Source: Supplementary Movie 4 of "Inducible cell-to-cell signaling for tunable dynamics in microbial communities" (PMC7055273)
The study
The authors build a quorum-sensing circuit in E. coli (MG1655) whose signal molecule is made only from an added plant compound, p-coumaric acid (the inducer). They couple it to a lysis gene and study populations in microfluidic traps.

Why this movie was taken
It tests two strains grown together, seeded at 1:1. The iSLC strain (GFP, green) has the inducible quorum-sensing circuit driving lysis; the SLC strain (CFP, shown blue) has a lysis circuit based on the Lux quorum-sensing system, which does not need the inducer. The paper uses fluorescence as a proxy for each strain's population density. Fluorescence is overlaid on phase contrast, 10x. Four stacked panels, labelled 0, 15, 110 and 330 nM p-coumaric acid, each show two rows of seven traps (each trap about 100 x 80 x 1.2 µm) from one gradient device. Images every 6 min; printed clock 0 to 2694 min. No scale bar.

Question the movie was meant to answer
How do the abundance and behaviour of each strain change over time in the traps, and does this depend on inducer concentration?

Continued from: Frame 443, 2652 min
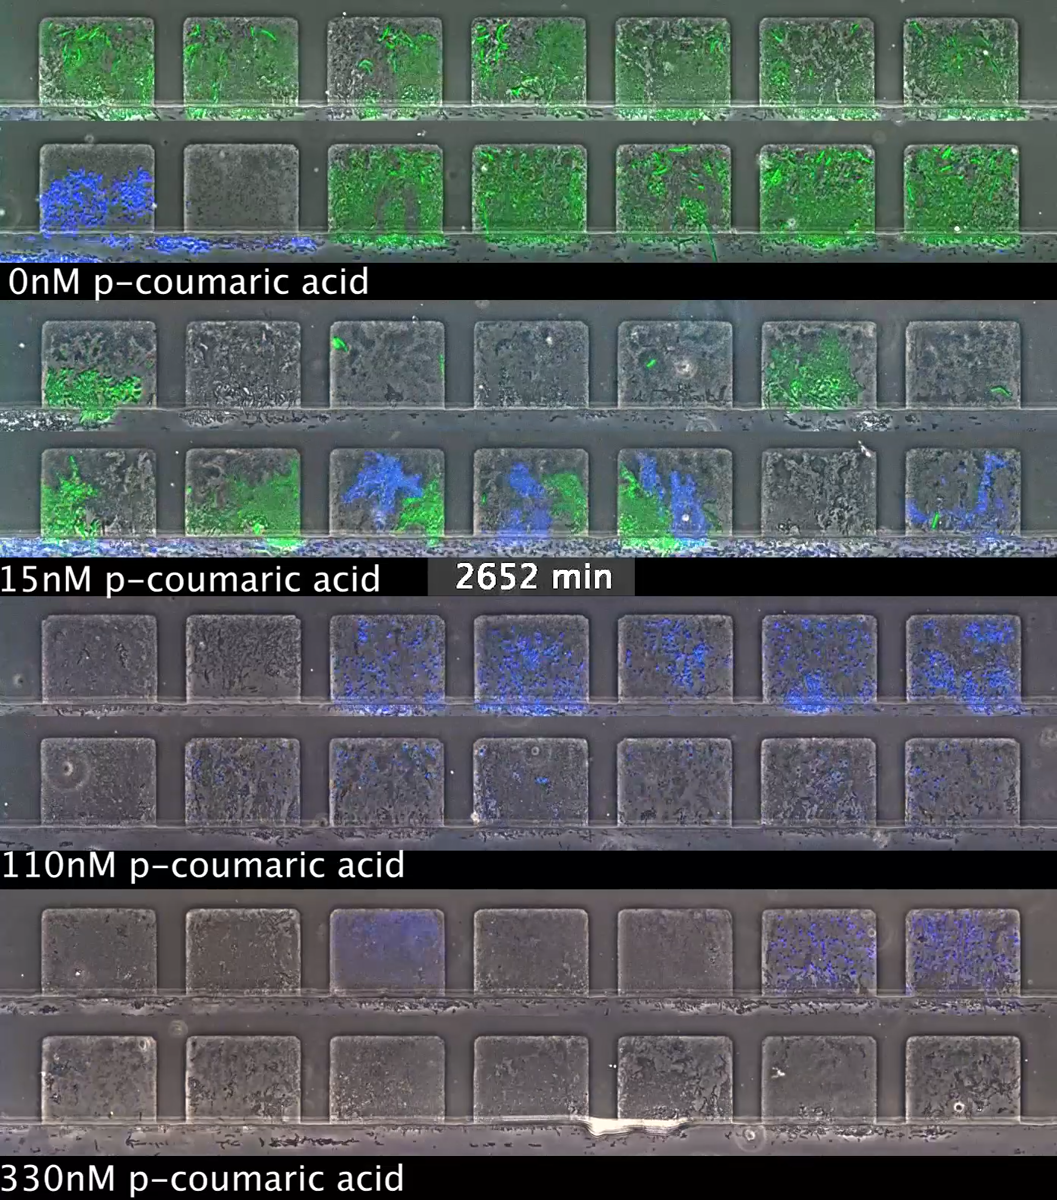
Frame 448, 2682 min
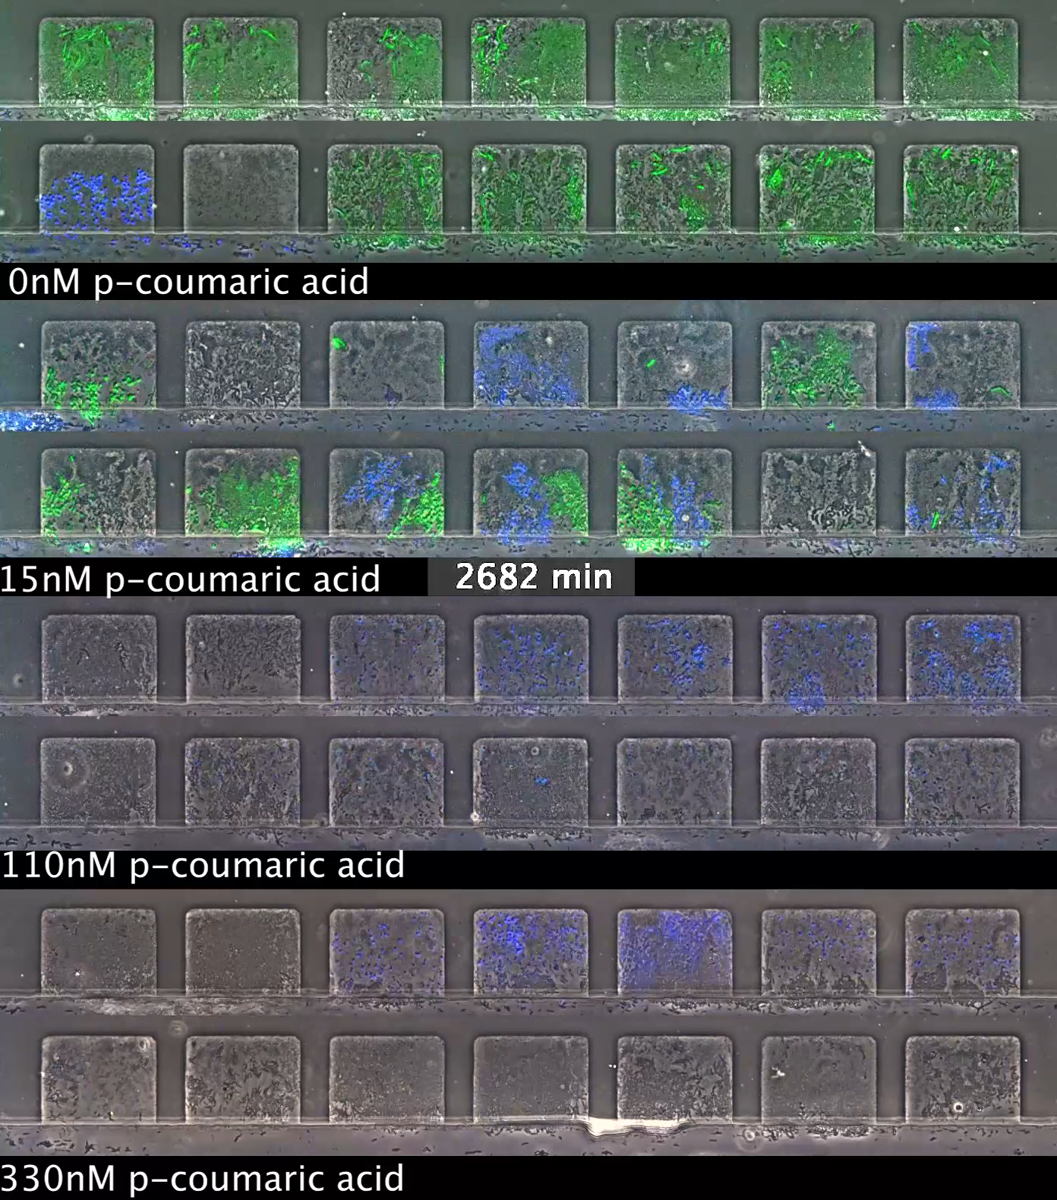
SLC at 330 nM is carrying its lysis round into the traps it had skipped. The third upper trap peaks in CFP at 2658 min and is already fragmenting by 2664 min, the fourth follows from about 2664 min and the fifth from about 2670 min, while the first two stay dark. That order fits signal passing inward, but the fifth fires last despite bordering the first trap to activate, so local readiness still counts.

At 0 nM, SLC in the lower channel lyses and largely clears as iSLC in all five neighbouring traps breaks into gaps, while upper-row iSLC repacks. This revives SLC signal or lost packing as contributors, though leaky iSLC lysis remains possible.

At 15 nM, two upper-row iSLC populations loosen by about 2664 min, before SLC there turns CFP-positive from 2670 min, again favouring self-lysis. In the lower row, SLC fragments and bordering iSLC now opens gaps, most of it surviving. At 110 nM, only remnants fade.

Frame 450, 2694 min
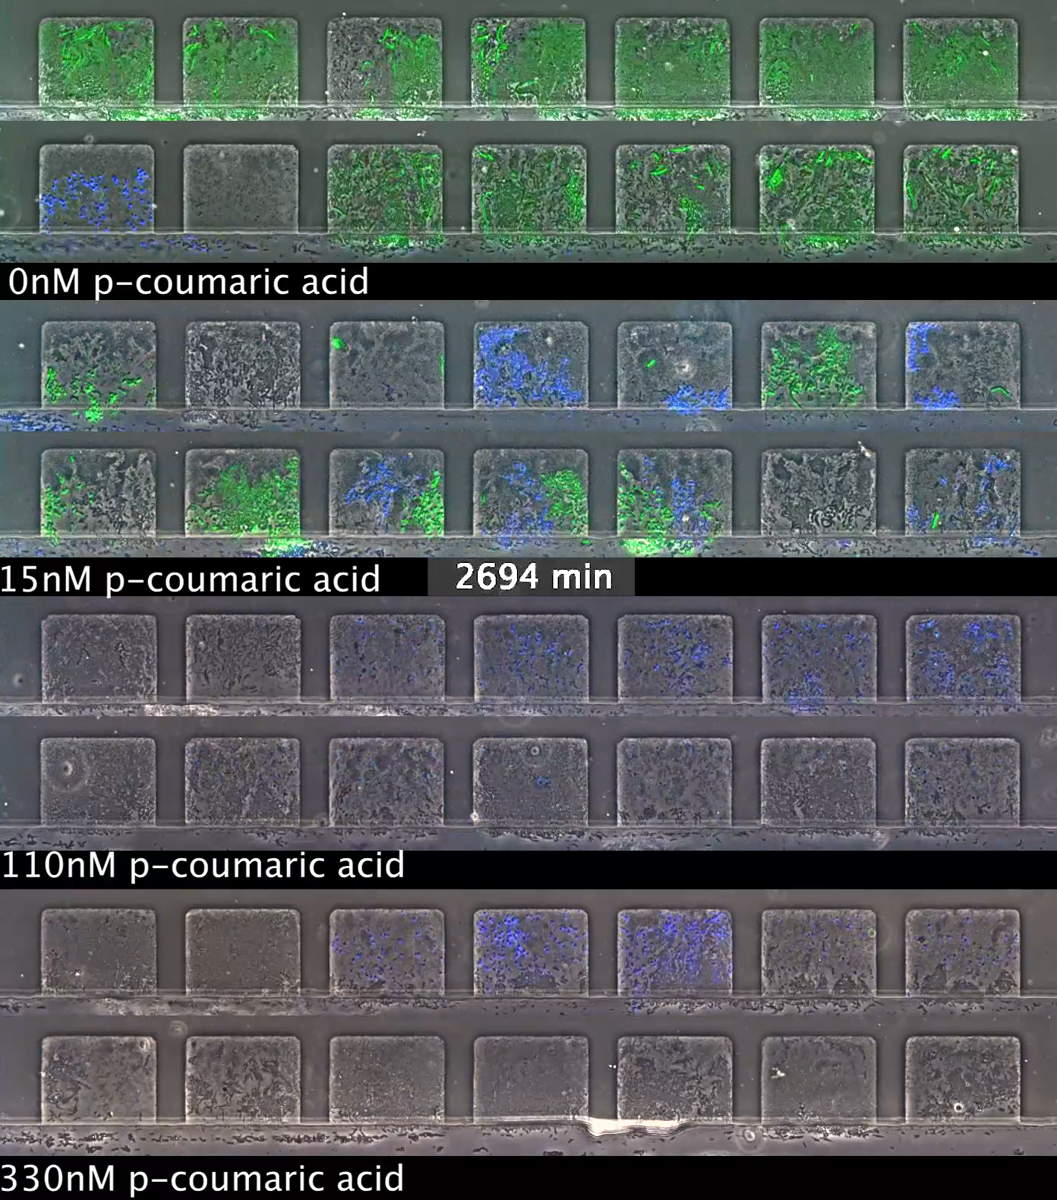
SLC finishes its lysis wave at 330 nM: the CFP-positive lawn in the fifth upper trap opens into separate bright cells or remnants within 12 min, while the first two traps still have not fired. At 0 nM, CFP-positive SLC survivors or remnants thin further in the lower end trap. Neighbouring iSLC stays gapped, while the upper row remains largely packed.

At 15 nM, SLC zones in the upper row brighten as gaps widen, and the CFP-positive mass in the channel shrinks. iSLC keeps declining: the first upper population is down to scattered clumps, and the second lower one loosens without CFP inside the trap. Self-lysis fits, though SLC in the channel could contribute signal or loosen packing.

The movie ends with inducer dependence clear: iSLC dominates most traps at 0 nM, crashes and regrows alongside SLC at 15 nM, and is lost from view at 110 and 330 nM, where SLC keeps cycling. Early self-lysis probably explains that loss, but dim iSLC survivors cannot be excluded.

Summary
Each E. coli strain limits itself by making a diffusible signal that, above threshold, triggers lysis; survivors then regrow. SLC makes its signal unaided, while iSLC needs p-coumaric acid. Both strains were seeded at low density (0 min). At 110 and 330 nM, GFP-positive iSLC area fell by roughly 60–80% between about 72 and 144 min, probably by early self-lysis. SLC then cycled alone: dark lawns turned CFP-positive, burst within tens of minutes and regrew. A given trap usually fired again after about 300–370 min, with wide scatter. Firing was sometimes row-wide (330 nM at 522, 1074 and 1662 min; 110 nM at 954 min) and sometimes in single traps. At 15 nM both strains persisted. iSLC held mainly the trap mouths, expanded, crashed near SLC lysis or sometimes before CFP appeared in the same trap (1368–1386, 2550–2592 min), and regrew from survivors. At 0 nM, iSLC filled most traps and took over several that SLC vacated, but opened into gaps around 1806 and 2340 min before repacking. SLC held two traps there from about 300 min on and fired in them only rarely (first at 1614 and 1650 min).

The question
The movie answers it partly. Dependence on inducer is clear: at 1074 and 2694 min, GFP-positive iSLC occupies most traps at 0 nM, shares traps with SLC at 15 nM, and is almost or wholly gone at 110 and 330 nM, where only SLC pulses are seen. SLC cycles at every concentration, so inducer mainly decides iSLC's fate. The study's iSLC-only movie (to 1338 min) shows that 330 nM alone reduces iSLC to isolated bright cells, but at 110 nM it regrew densely in three lower traps; its loss here at 110 nM therefore probably also reflects competition with SLC or sparser seeding. iSLC alone at 15 nM also keeps its GFP near the mouths, so SLC is not needed to confine it there. Strain abundance is less certain. SLC becomes CFP-positive only briefly before lysis, and packed dark lawns (lower 0 nM traps, 1074 min) later proved to be SLC, so CFP tracks activation more than numbers. Dim iSLC could be missed. There is one device.

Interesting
Uninduced iSLC repeatedly breaks up into gaps and long cells at 0 nM (1806, 2340, 2694 min). Several openings (from about 1734, 2004, 2190 and 2250 min) start before CFP shows in the adjacent channel, so leaky lysis expression looks more likely than SLC signal or lost packing, but the cause is not settled. The iSLC-only movie shows only mild gaps at 0 nM but ends at 1338 min, before the largest breakups. Running it longer, with and without added SLC signal or the lysis gene, would separate them.

SLC shifts between row-wide and trap-by-trap firing (330 nM at 522 and 1074 min; 110 nM at 2340 min). Signal carried by the channel probably couples traps while local density sets readiness; I am moderately confident, because traps that had fired at different times still switched on together at 1074 min. Varying flow, or expressing a signal-degrading enzyme in the channel population, would test this.

One GFP-bright rod at 330 nM stayed in place without founding a colony through several SLC lysis rounds, from 1074 to about 2394 min. Similar bright, non-dividing cells persist when iSLC is alone, so SLC is not needed to produce them. It could be arrested, dead or a tolerant survivor; I cannot tell which. A viability dye, then inducer removal to see whether it divides, would decide.

